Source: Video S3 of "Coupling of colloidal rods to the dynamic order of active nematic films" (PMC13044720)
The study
The authors place micrometre-scale magnetic rods (10 to 30 µm long, 370 or 500 nm average diameter) in water about 5 µm above a film of microtubule bundles driven by kinesin motors at an oil-water interface. They track the rods to study the film's flow, its local bundle direction (the director) and the forces it generates. It is a cell-free system.

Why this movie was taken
It is a further example of a rod close to a film. If it is Video S3, no realignment test is described; if it is Video S4, a hand-held magnet holds the rod roughly perpendicular to the film. Single greyscale panel; the imaging mode is not stated for this movie, but it looks like bright-field, with the film as fine line texture. The red circle is not explained but presumably marks the rod. Acquired at 1 frame per second (both candidates); no clock or scale bar is visible in the first and last frames.

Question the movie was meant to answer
How do the position and orientation of the rod change over time, compared with the film beneath it?

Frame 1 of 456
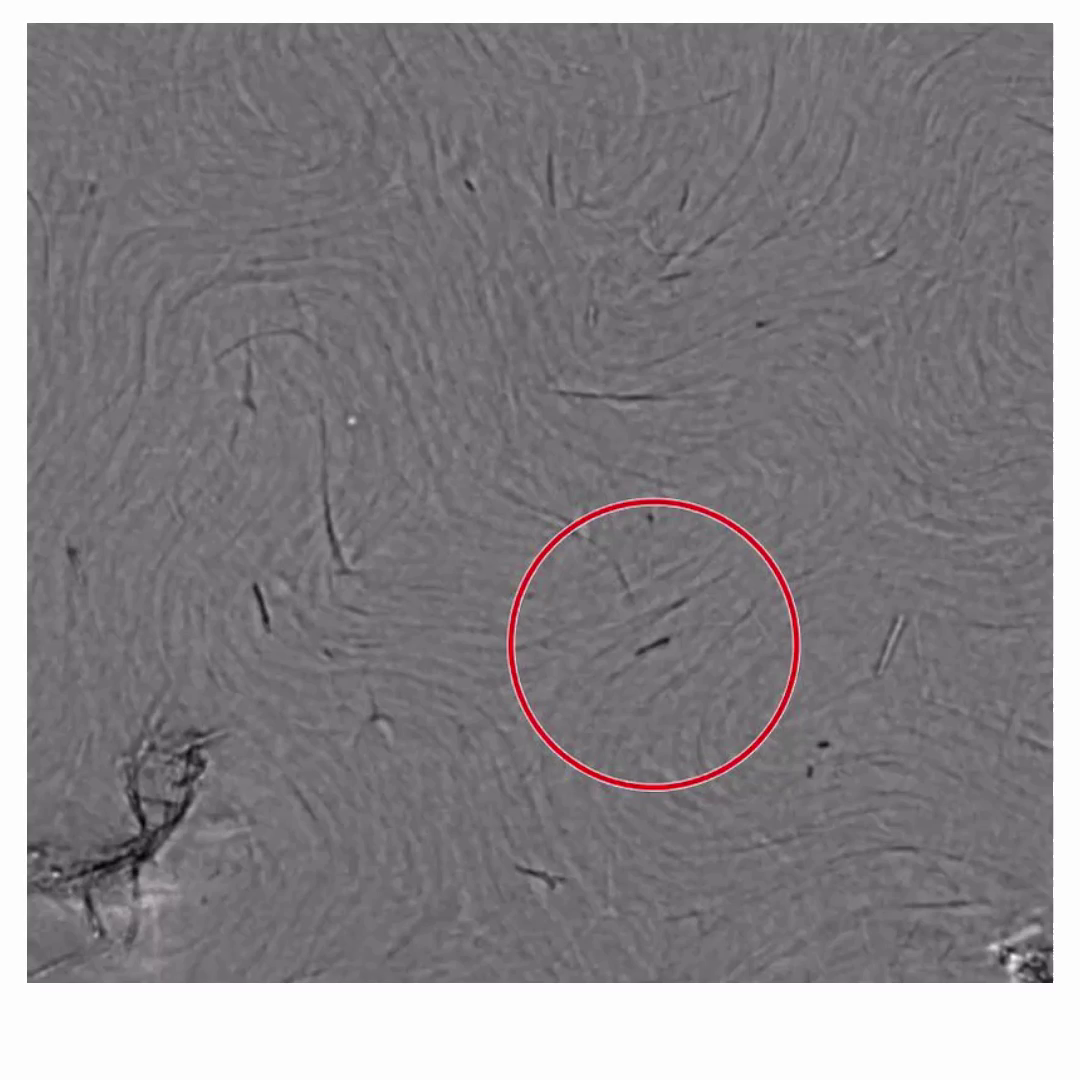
This is a cell-free active nematic: microtubule bundles packed into a thin film at an oil-water interface and driven by kinesin. In such films, clustered kinesins burn ATP as they walk along neighbouring microtubules and slide those of opposite polarity apart. The bundles extend, buckle and fracture, which creates defects in alignment and keeps the film flowing. A magnetic rod in the water just above has no motors, so the film's flow should carry it and shear should turn it; hydrodynamic or direct contact with bundles may also align it. The experiment asks whether the rod follows the director beneath it or departs from it.

The film is already well ordered locally but strongly bent over longer distances, with bundles sweeping through arcs and sharp turns, as expected of a film that has been active for some time; one frame cannot show flow. The dark rod inside the circle lies nearly parallel to the oblique bundles around it, so it starts close to the local director. Its elongated outline argues against it standing upright now, though some tilt is possible. Other rod-like objects are scattered over the film, and the dense branched mass near the edge is probably aggregated bundles or other material, outside the ordered layer.

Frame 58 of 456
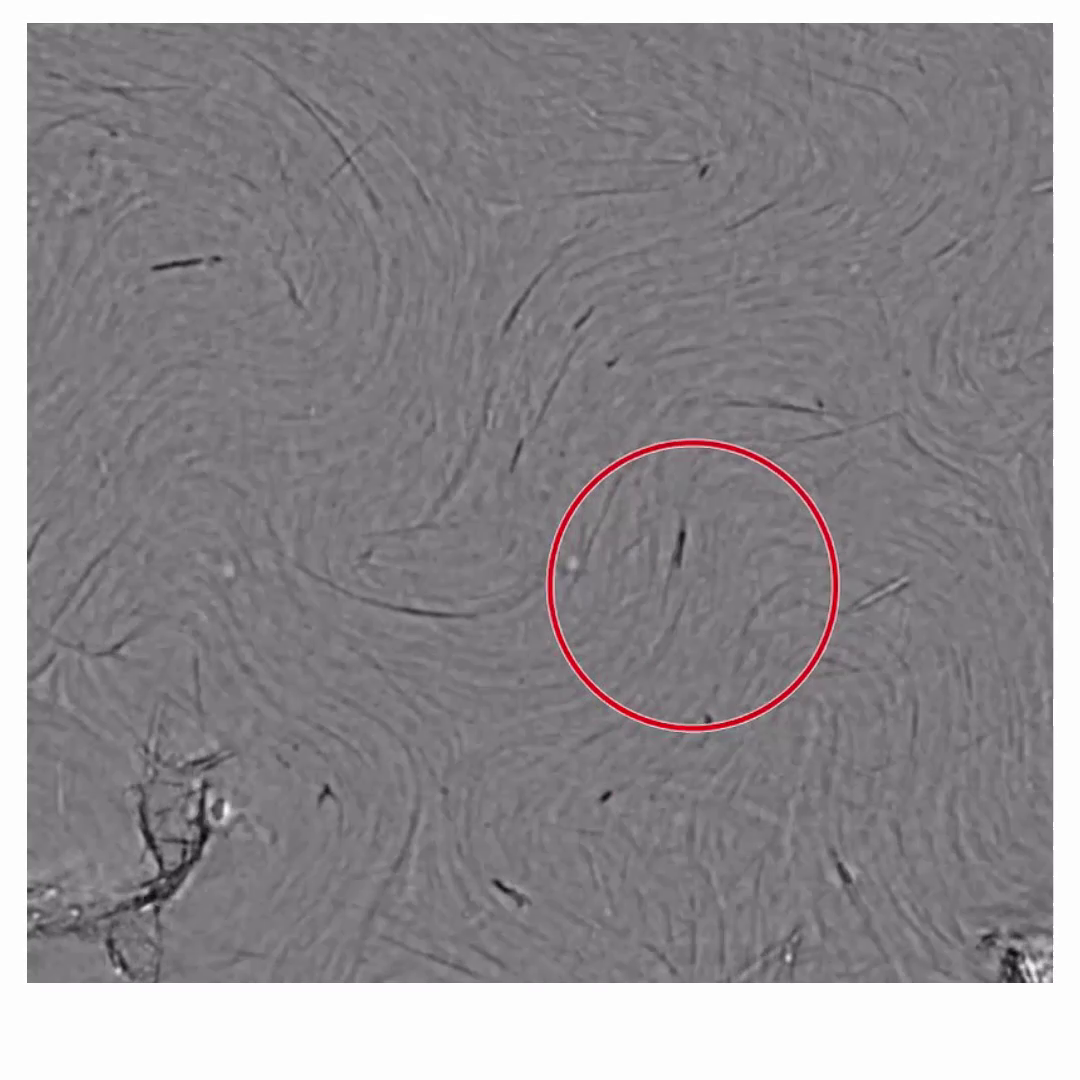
Active stress is now visibly driving flow: over about 45 s (roughly every fifth frame only repeats the last, so frame counts overstate time) the arcs of bundles reorganise, while the dense mass stays almost fixed, supporting its place outside the flowing layer. The rod first holds its direction for about 16 s, then turns counterclockwise by some 55° and is carried about 2.5 rod lengths, fastest late in the interval. Bundles close around it turn with it and stay within about 10° of its axis, so it follows the local director.

Vorticity could explain part of this turn, because a long curved strand beside the rod's path moves the opposite way, implying shear of the same rotational sense. Stretching and alignment by nearby bundles would give a similar result, so they are not separated here. The pale-cored, probably higher rod nearby turns clockwise instead while hardly travelling, which argues against one uniform field steering both, if both are magnetic. The circled rod keeps nearly the same apparent length, so it probably stays lying flat.

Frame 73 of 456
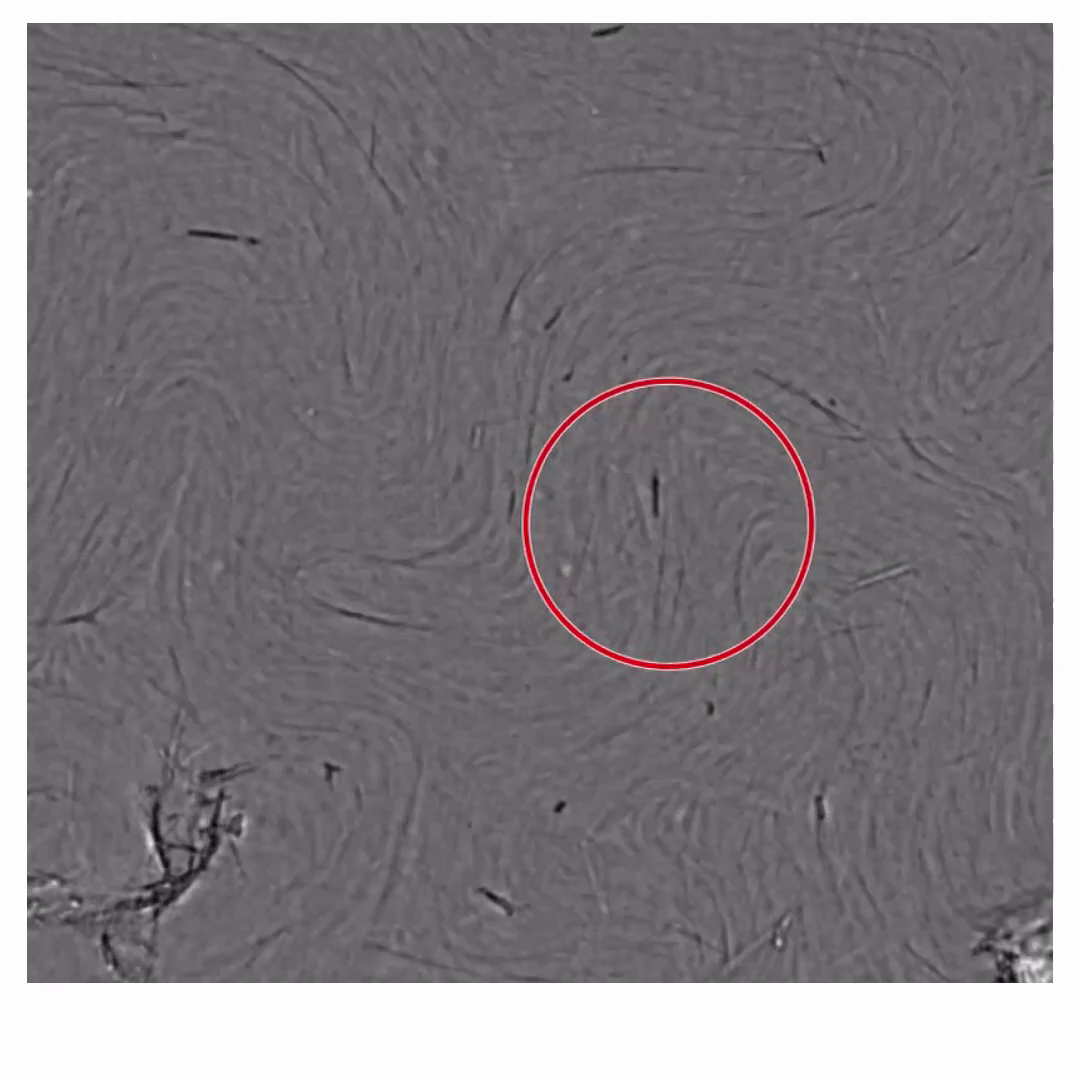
The film now carries the rod roughly lengthwise: in about 12 s it travels about one and a half rod lengths, some 25–35° off its own axis. If it is 10–30 µm long, that is roughly 1–4 µm/s, plausible for kinesin-driven flow. It turns only about 10° more counterclockwise, mostly in the first several seconds, then nearly holds its angle while still moving.

The bundles beneath it rotate in step, from slightly oblique to parallel with the rod within about 5°, so it still follows the local director. A neighbouring dark rod moves about as far in the opposite direction and also turns counterclockwise, supporting shear of the sense proposed earlier. Shear rotates a thin rod most slowly when it lies along the flow, which may explain the stall, but alignment by the bundles would also hold it there.

Other rods, and a long strand ahead of the circled rod, turn clockwise, further evidence that local flow dominates over any uniform field.

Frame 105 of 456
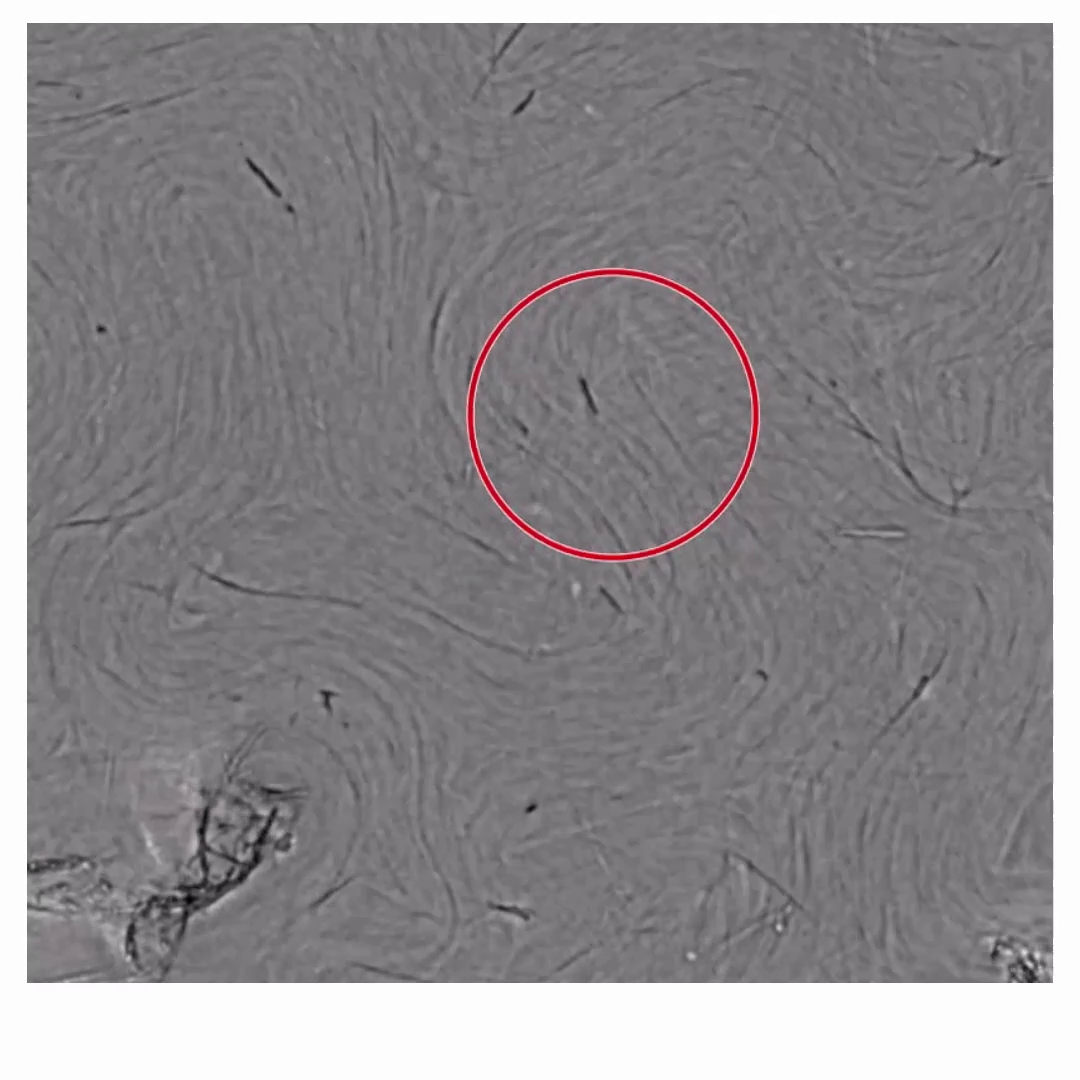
The film's flow now bends as it carries the rod, and the rod's turning resumes after its brief stall. Over about 25 s it travels about three rod lengths and rotates roughly 20° more counterclockwise, fairly steadily after the first few seconds. Bundles in the circle turn the same way. Those trailing it end about 35–45° from their earlier near-parallel direction, but those closest around the rod stay within about 8° of its axis. It is entering a strongly curved region, so it seems to follow the bundles right beneath it and not the average over a wider area.

A short dark object beside it moves the opposite way, again consistent with counterclockwise shear. Elsewhere, dark rods turn in both senses, as expected if neighbouring vortices steer them. Beyond the circle, a long strand rotates clockwise and develops a sharp kink, probably buckling under active stress.

The dense mass, earlier described as almost fixed, now shifts and deforms, so it is at least partly coupled to the flow.

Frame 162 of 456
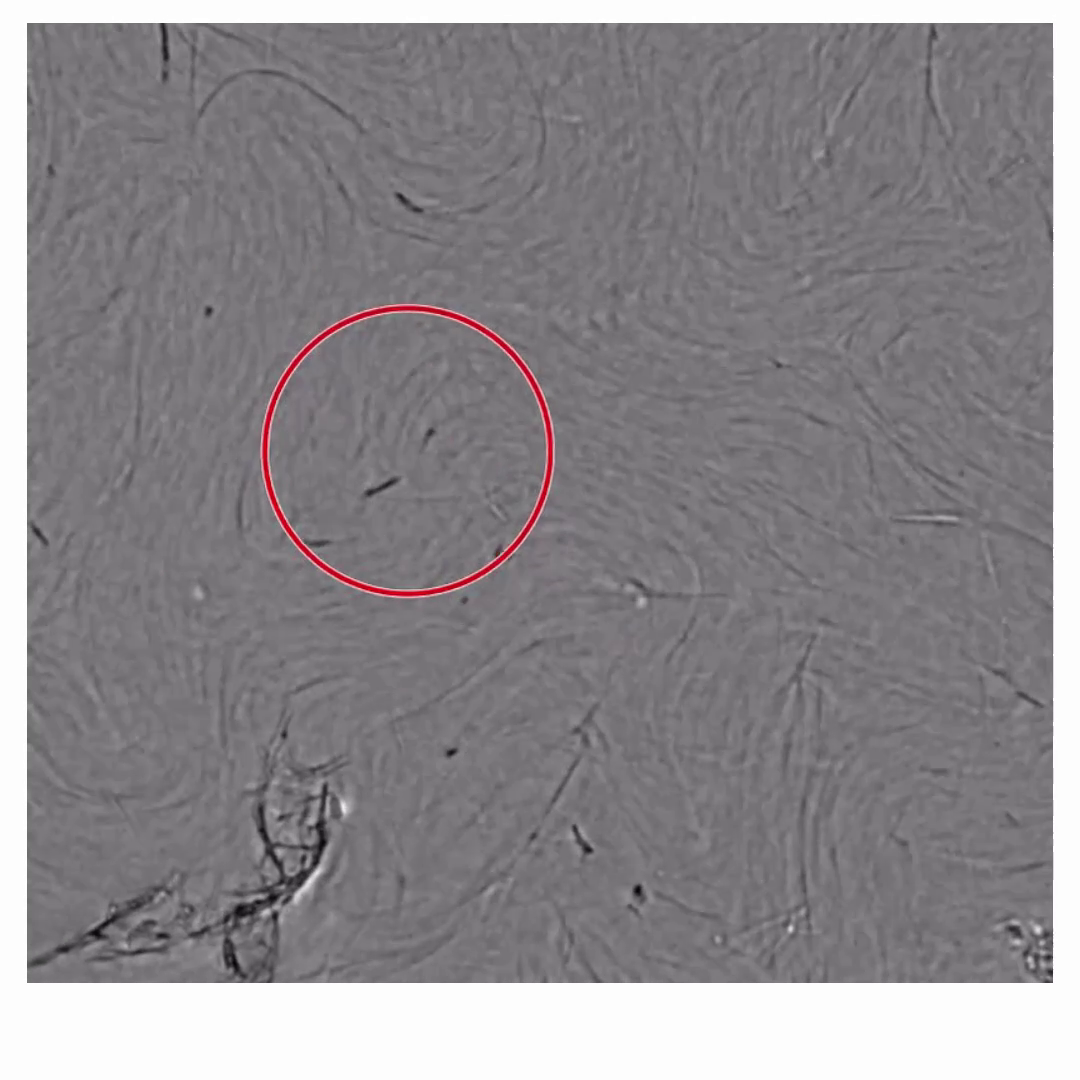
The film now sweeps the rod through a counterclockwise swirl, turning it about 95° in roughly 45 s. Turning is slow for the first 15 s or so, then speeds up, peaking near 4°/s late in the interval before easing. The rod's path curves the same way over about six rod lengths, at first steeply across its axis, so the flow is carrying it rather than the rod sliding along bundles.

A short dark object beside the rod orbits about halfway around it in the same sense, and both it and a second slender neighbour also rotate counterclockwise. The film texture around the rod also turns by about as much as the rod. This strengthens the case for local vorticity as the main driver here. Bundles around the rod lead it by about 15° partway through, then end in strong curvature, shallow below it and steeper above, so no single director is clear enough to test alignment.

Two dark rods outside the swirl turn clockwise, while the pale-cored one drifts with almost no rotation, probably because it is higher and weakly coupled. A common field still looks unlikely to dominate.

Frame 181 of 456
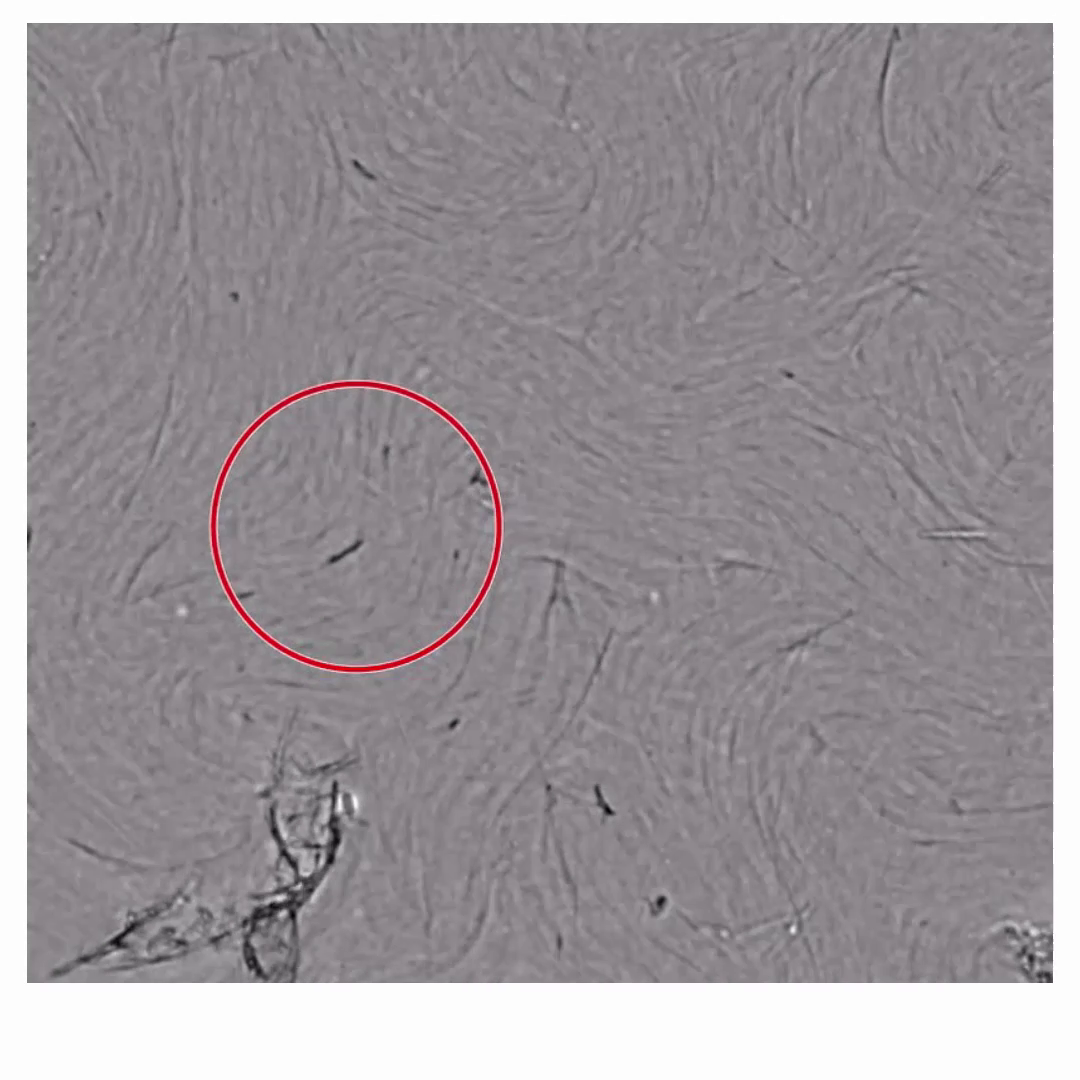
The swirl persists, but the rod has nearly stopped turning with it. It gains roughly 10° counterclockwise in the first 5–7 s, then holds its angle within a few degrees, while the flow carries it about two rod lengths in 15 s, slowing toward the end. Its path lies some 30° from its axis, so the film is still carrying it obliquely.

Loss of circulation is unlikely to explain the stall. On the far side of the circle a dark fragment moves opposite to the rod, and beyond it a forked bundle sweeps the same way nearly twice as fast as the rod, probably driven by active extension. The short object formerly close to the rod turns about 30° more counterclockwise and falls behind, widening their gap by about half, which suggests stretching as well as rotation.

Strain could therefore be balancing vorticity on the long rod. Bundles beneath it come to within about 6° of its axis as the stall sets in, so alignment by the director is equally possible; those farther into the circle stand much steeper. In such films bundles extend along their own direction (PMC10321743), so strain and director tend to favour the same angle.

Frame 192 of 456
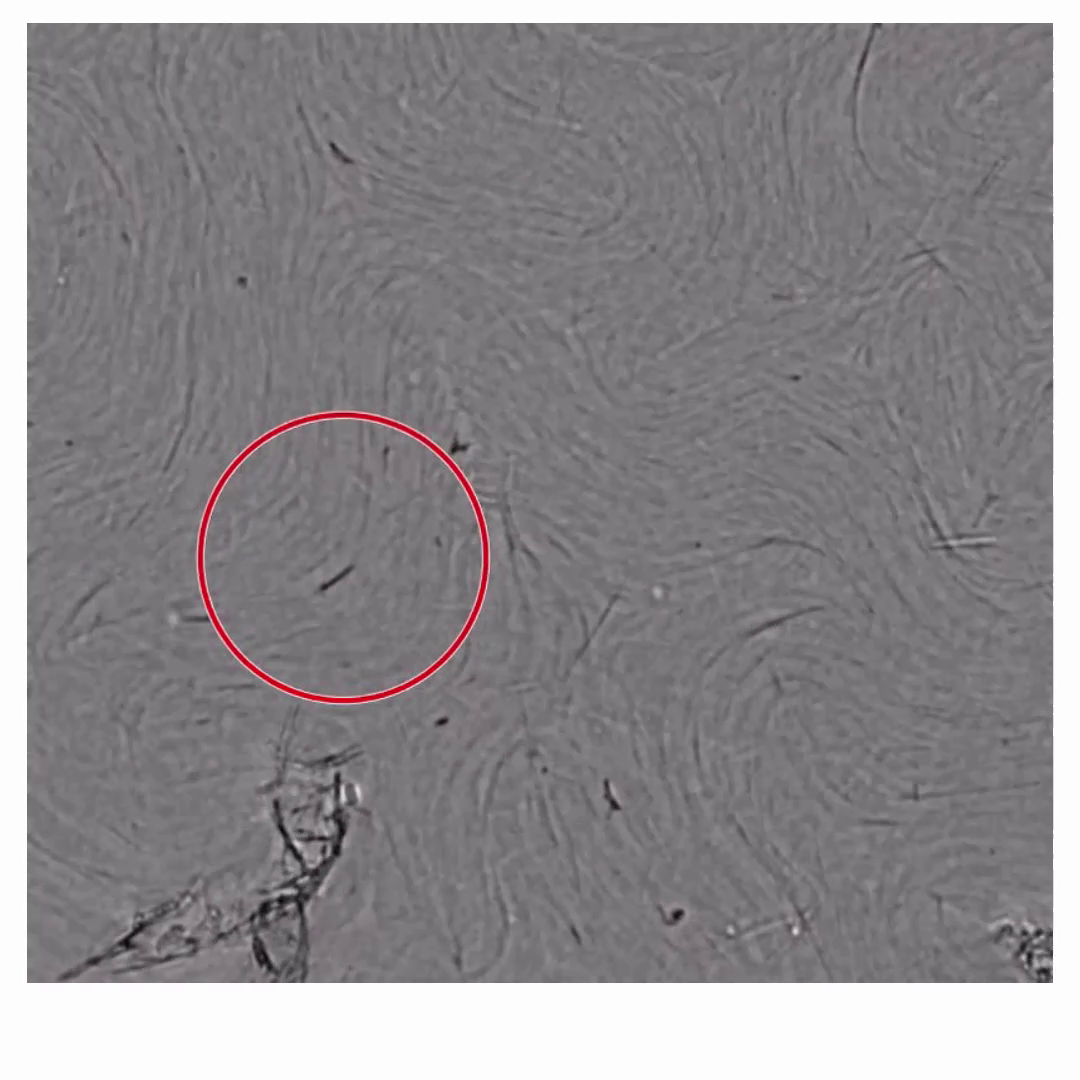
The film keeps stretching around the rod, with the swirl now weak close by, while the rod holds its angle, gaining at most a few degrees counterclockwise in about 9 s. The flow carries it only about two-thirds of a rod length, more slowly than before and still some 35° off its axis, so it remains a passenger rather than sliding along bundles.

Small particles around it now map the flow. One ahead of the rod and one behind it move about a quarter farther apart, along a line close to the rod's axis that barely turns. Fragments on the far side instead swing roughly 15–20° counterclockwise around the rod. That strengthens the case that extension along the rod steadies it. Bundles may be held in the same way, so director alignment is not excluded: they curve from shallow ahead of the rod to steep on the far side, and those next to the rod lie within about 3° of its axis.

The forked bundle advances about three times as far as the rod, showing how uneven the active flow is.

